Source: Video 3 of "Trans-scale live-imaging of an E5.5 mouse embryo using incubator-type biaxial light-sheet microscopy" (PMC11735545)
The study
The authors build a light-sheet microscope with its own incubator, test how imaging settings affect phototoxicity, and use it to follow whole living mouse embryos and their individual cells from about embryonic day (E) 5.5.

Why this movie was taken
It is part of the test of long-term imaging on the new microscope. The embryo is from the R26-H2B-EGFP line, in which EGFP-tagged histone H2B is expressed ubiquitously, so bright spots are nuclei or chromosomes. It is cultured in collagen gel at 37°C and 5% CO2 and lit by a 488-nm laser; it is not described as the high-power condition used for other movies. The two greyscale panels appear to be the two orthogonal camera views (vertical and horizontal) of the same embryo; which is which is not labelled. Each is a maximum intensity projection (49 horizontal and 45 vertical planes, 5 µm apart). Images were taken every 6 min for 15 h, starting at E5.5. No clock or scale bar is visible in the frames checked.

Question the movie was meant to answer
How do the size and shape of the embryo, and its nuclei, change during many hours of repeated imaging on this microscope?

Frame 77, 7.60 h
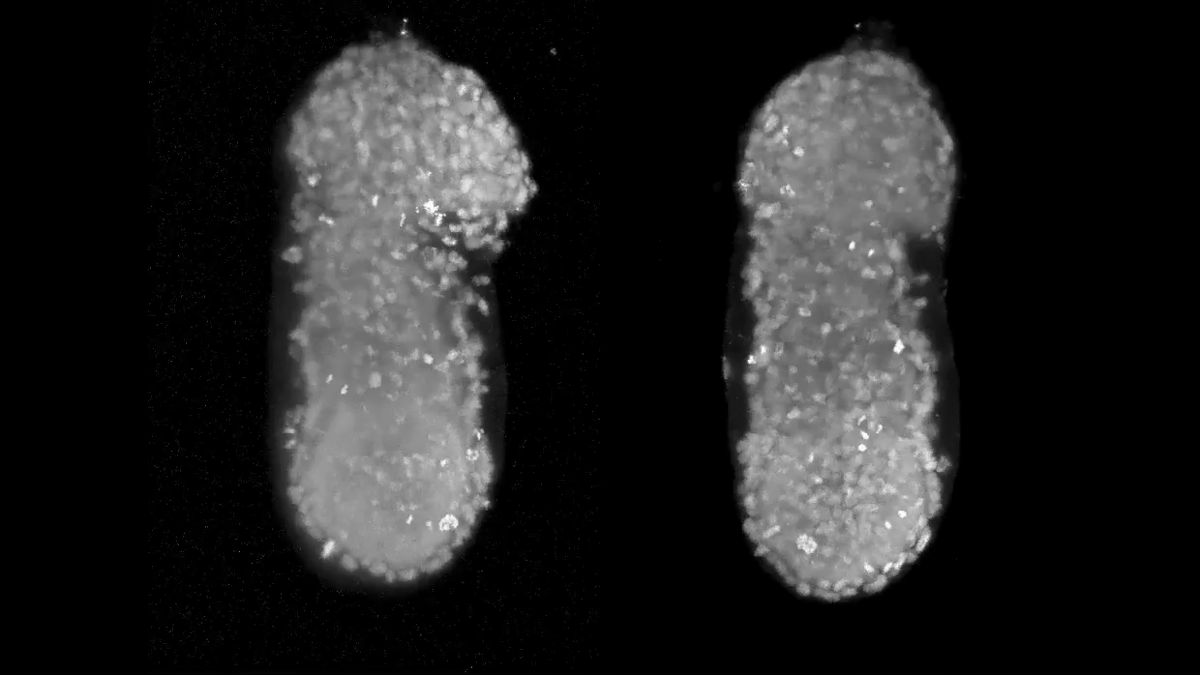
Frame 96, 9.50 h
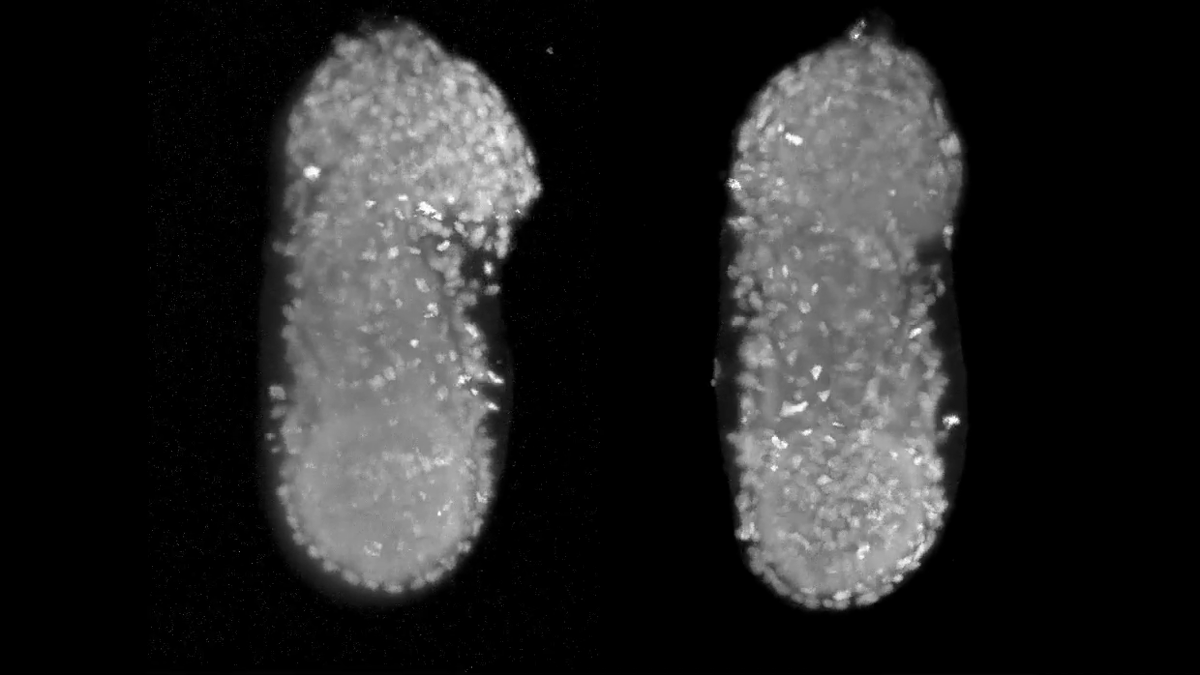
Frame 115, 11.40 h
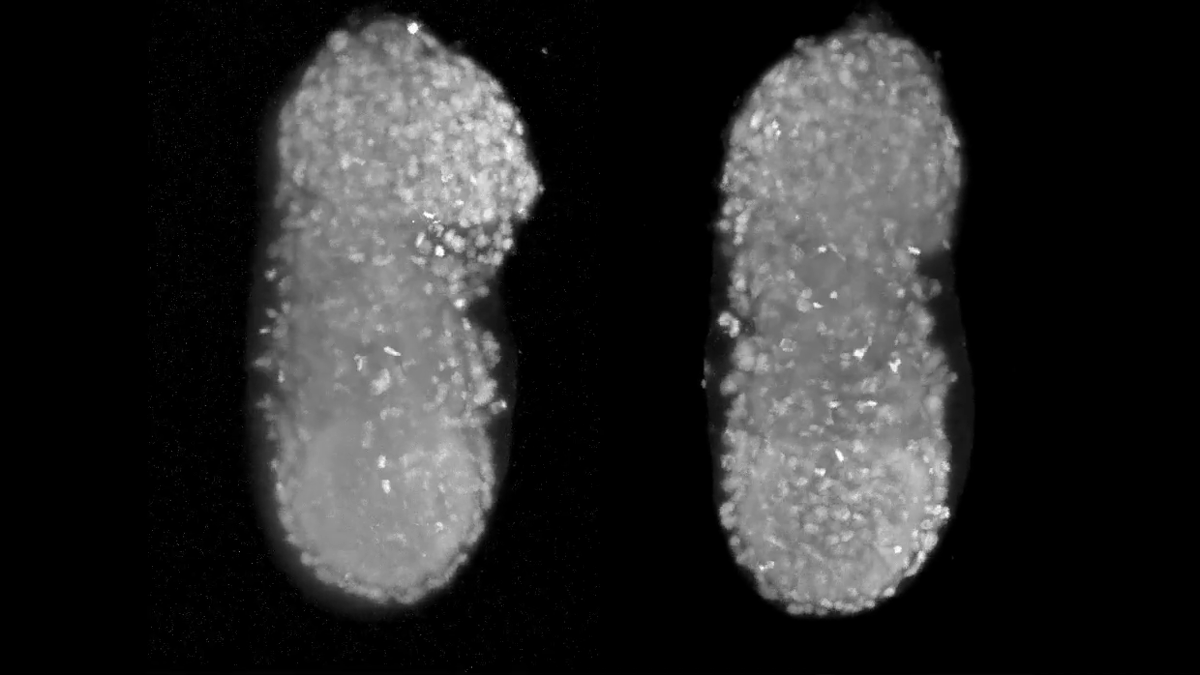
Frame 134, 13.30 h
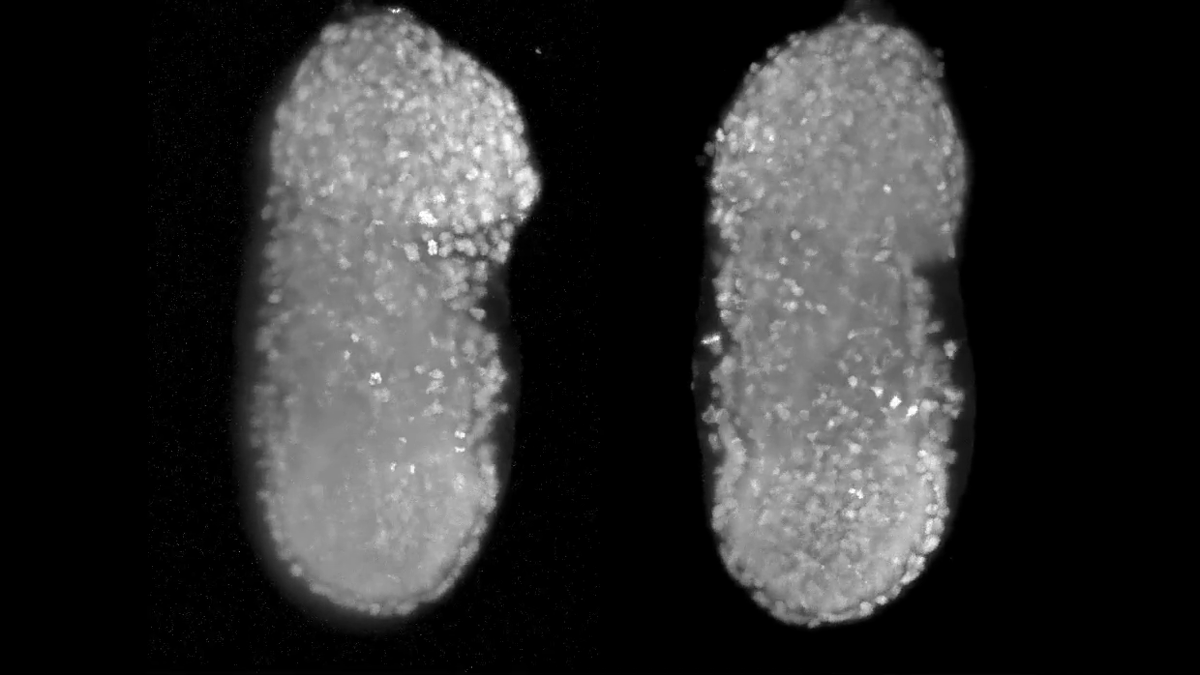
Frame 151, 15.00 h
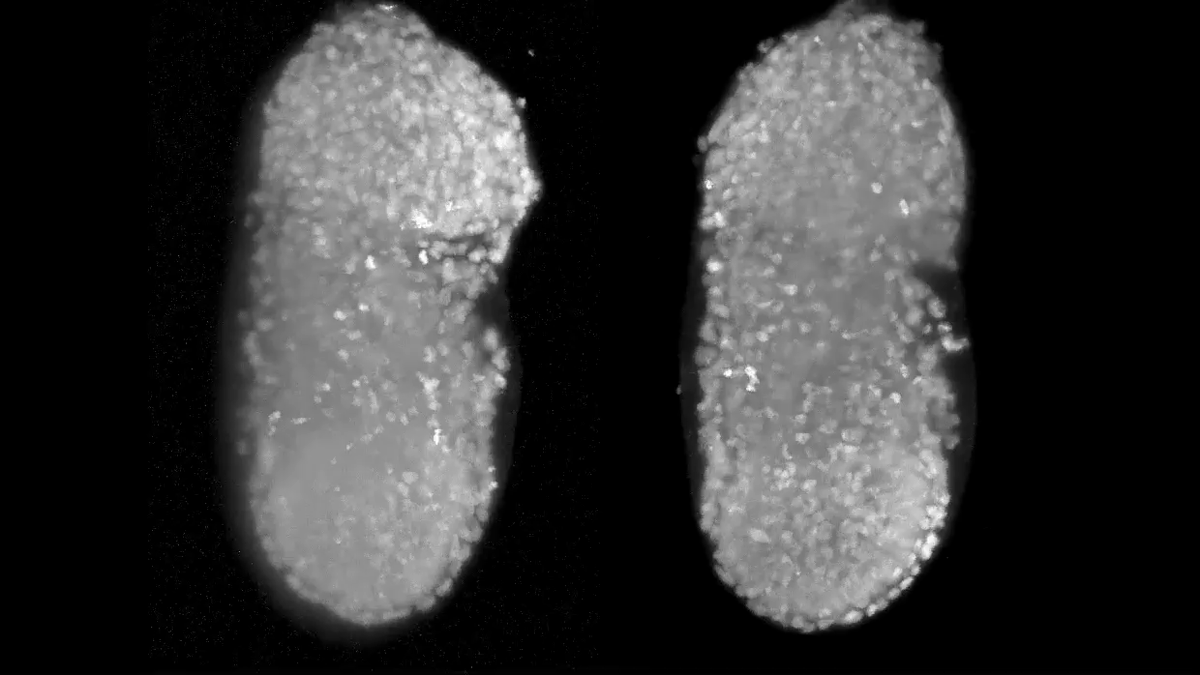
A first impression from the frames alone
One-sided cluster of mitoses near the posterior epiblast border. From about 12.4 to 14.1 h condensed plates and separating pairs are concentrated toward the posterior flank near the border, with fewer on the anterior half at 12.8-13.3 h. In the same period bright nuclei extend proximally on that side and the once crisp border becomes blurred and oblique. This site lies near where the primitive streak later forms, so a local proliferative zone before gastrulation is possible. Chance clustering, better optical access on that side, or a mainly endodermal burst are alternatives.

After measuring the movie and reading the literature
Brief cluster of cell divisions, probably chance
In one mouse embryo about eight cells on the future tail side and three on the other divided within roughly an hour, mostly outside the epiblast; this is too few to tell from chance, and an equally lopsided burst occurred on the opposite side three hours earlier.

The decisive tests, mitotic index per nucleus in 3D and repetition in other healthy embryos, cannot be run on these projections. What can be counted does not establish a posterior growth zone.

Real divisions are there. From 12.4 to 13.4 h, condensed plates and separating pairs are conspicuous on the right of the vertical view. Right is probably posterior, because Video 7 appears to show the same embryo with its migrating distal endoderm to the left. Counted in every frame, the bias looks overwhelming: 4 left and 40 right in frames 121-130. Ordinary nuclei are equally numerous on both sides, though slightly brighter on the right.

Each division, however, is seen for several frames. Read as events, 10 of 17 clear divisions over frames 123-142 were on the right, and about 8 of 11 in the first hour and a quarter; neither differs from an even split. Automatic counts vary with threshold from 17 left and 16 right to 4 and 10. One threshold of three puts the right-side peak just above the shuffled limit, which I report as evidence against pure chance.

Place and time also disagree with a pre-streak zone. Eight of the ten clear right-side divisions lie proximal to the epiblast border, several on the rim. They are probably extraembryonic visceral endoderm, but tissue identity is untested. In the epiblast band, the lowest threshold gave 1 left and 6 right in frames 123-135, a small count in favour of the first reader; it was 7 and 8 over the full window and absent at the strictest threshold. Three hours earlier the bias was reversed: 7 to 12 left and 0 to 3 right in frames 86-105. An apparent left burst at 4-5 h was weaker when counted as events.

I tested whether neighbouring cells divide in cohorts. A first analysis suggested so, but once likely sister pairs were merged the excess was not significant. The border does blur slightly and tilt by about 10 px, then sharpens; no link to division was shown.

The source paper shows no regional division count in the text or figures I opened. The nearest known result is concerted embryonic visceral-endoderm division, stronger posteriorly, in five E5.5 embryos (PMC6553843). Video 5 has one-sided runs but is damaged and unoriented. I conclude: real divisions in one embryo, no demonstrated one-sided zone, low interest.

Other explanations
1. Local cohorts of related endoderm cells dividing together: about 15%. For: a short-range excess of close pairs in the first test (68 v 32 at 12-30 px), and source-paper daughters staying close in 155 of 160 endoderm lineages. Against: after stricter merging to remove sister pairs it is not significant (24-40 px, within 5 frames: 5 v 4.8, 11 v 6.9, 9 v 5.4; p=0.52, 0.063, 0.089), and nothing at 40-60 px.
2. Posterior proliferative zone in epiblast: about 5%. For: posterior side, right place near the border; epiblast-band events at >60 were 1/6 left/right in frames 123-135. Against: 7/8 over 125-142, and 1/3 and 1/1 at the higher thresholds; most clear divisions are proximal to epiblast; bias reversed earlier. Deep epiblast divisions may be missed.
3. Better optical access on the right: about 10% as main cause. For: modestly higher nuclear contrast. Against: equal peak counts and earlier left-sided burst.
4. Light damage or death: below 3%. Against: plates resolve into daughter pairs.

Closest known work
PMC6553843 (opened), nearest: Fucci time-lapse of E5.5 embryos finds a coordinated burst of divisions in embryonic visceral endoderm, stronger posteriorly (mVenus+ fall 49.9% v 19.6%, n=5). Same: live E5.5 endoderm divisions compared by side. Different: embryonic region, tied to AVE migration, five embryos. Left as new here: only a brief lopsided group, probably extraembryonic, in one embryo, not beyond chance.
PMC3704669 (opened): H2B-GFP light-sheet at E6-6.5; nuclear migration and division orientation; no posterior cluster in the passages read.
PMC7616279 (not opened; abstract opening): proliferation-induced crowding and delamination in gastrulation.
PMC11735545: source, opened.

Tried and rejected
A first blob detector also picked bright interphase rim nuclei. Per-frame counts exaggerated the bias. Local synchrony, favoured in my first draft, was dropped after sister-pair merging; at the looser merge it remained at 16-40 px (64 v 50.3, 48 v 32.2, 37 v 22.1; p=0.021, 0.004, 0.002), where sister pairs can still enter, with one further hit at 60-90 px (74 v 59, p=0.021) not repeated at the other thresholds. A combined analysis returned no output and was rerun without Video 1. Video 4 shows too few planes to count divisions. Possible 5-h spacing of left bursts was not tested. The test the claim needs most, mitoses per nucleus by tissue in 3D in several embryos with epiblast and streak markers, cannot be run on these movies.

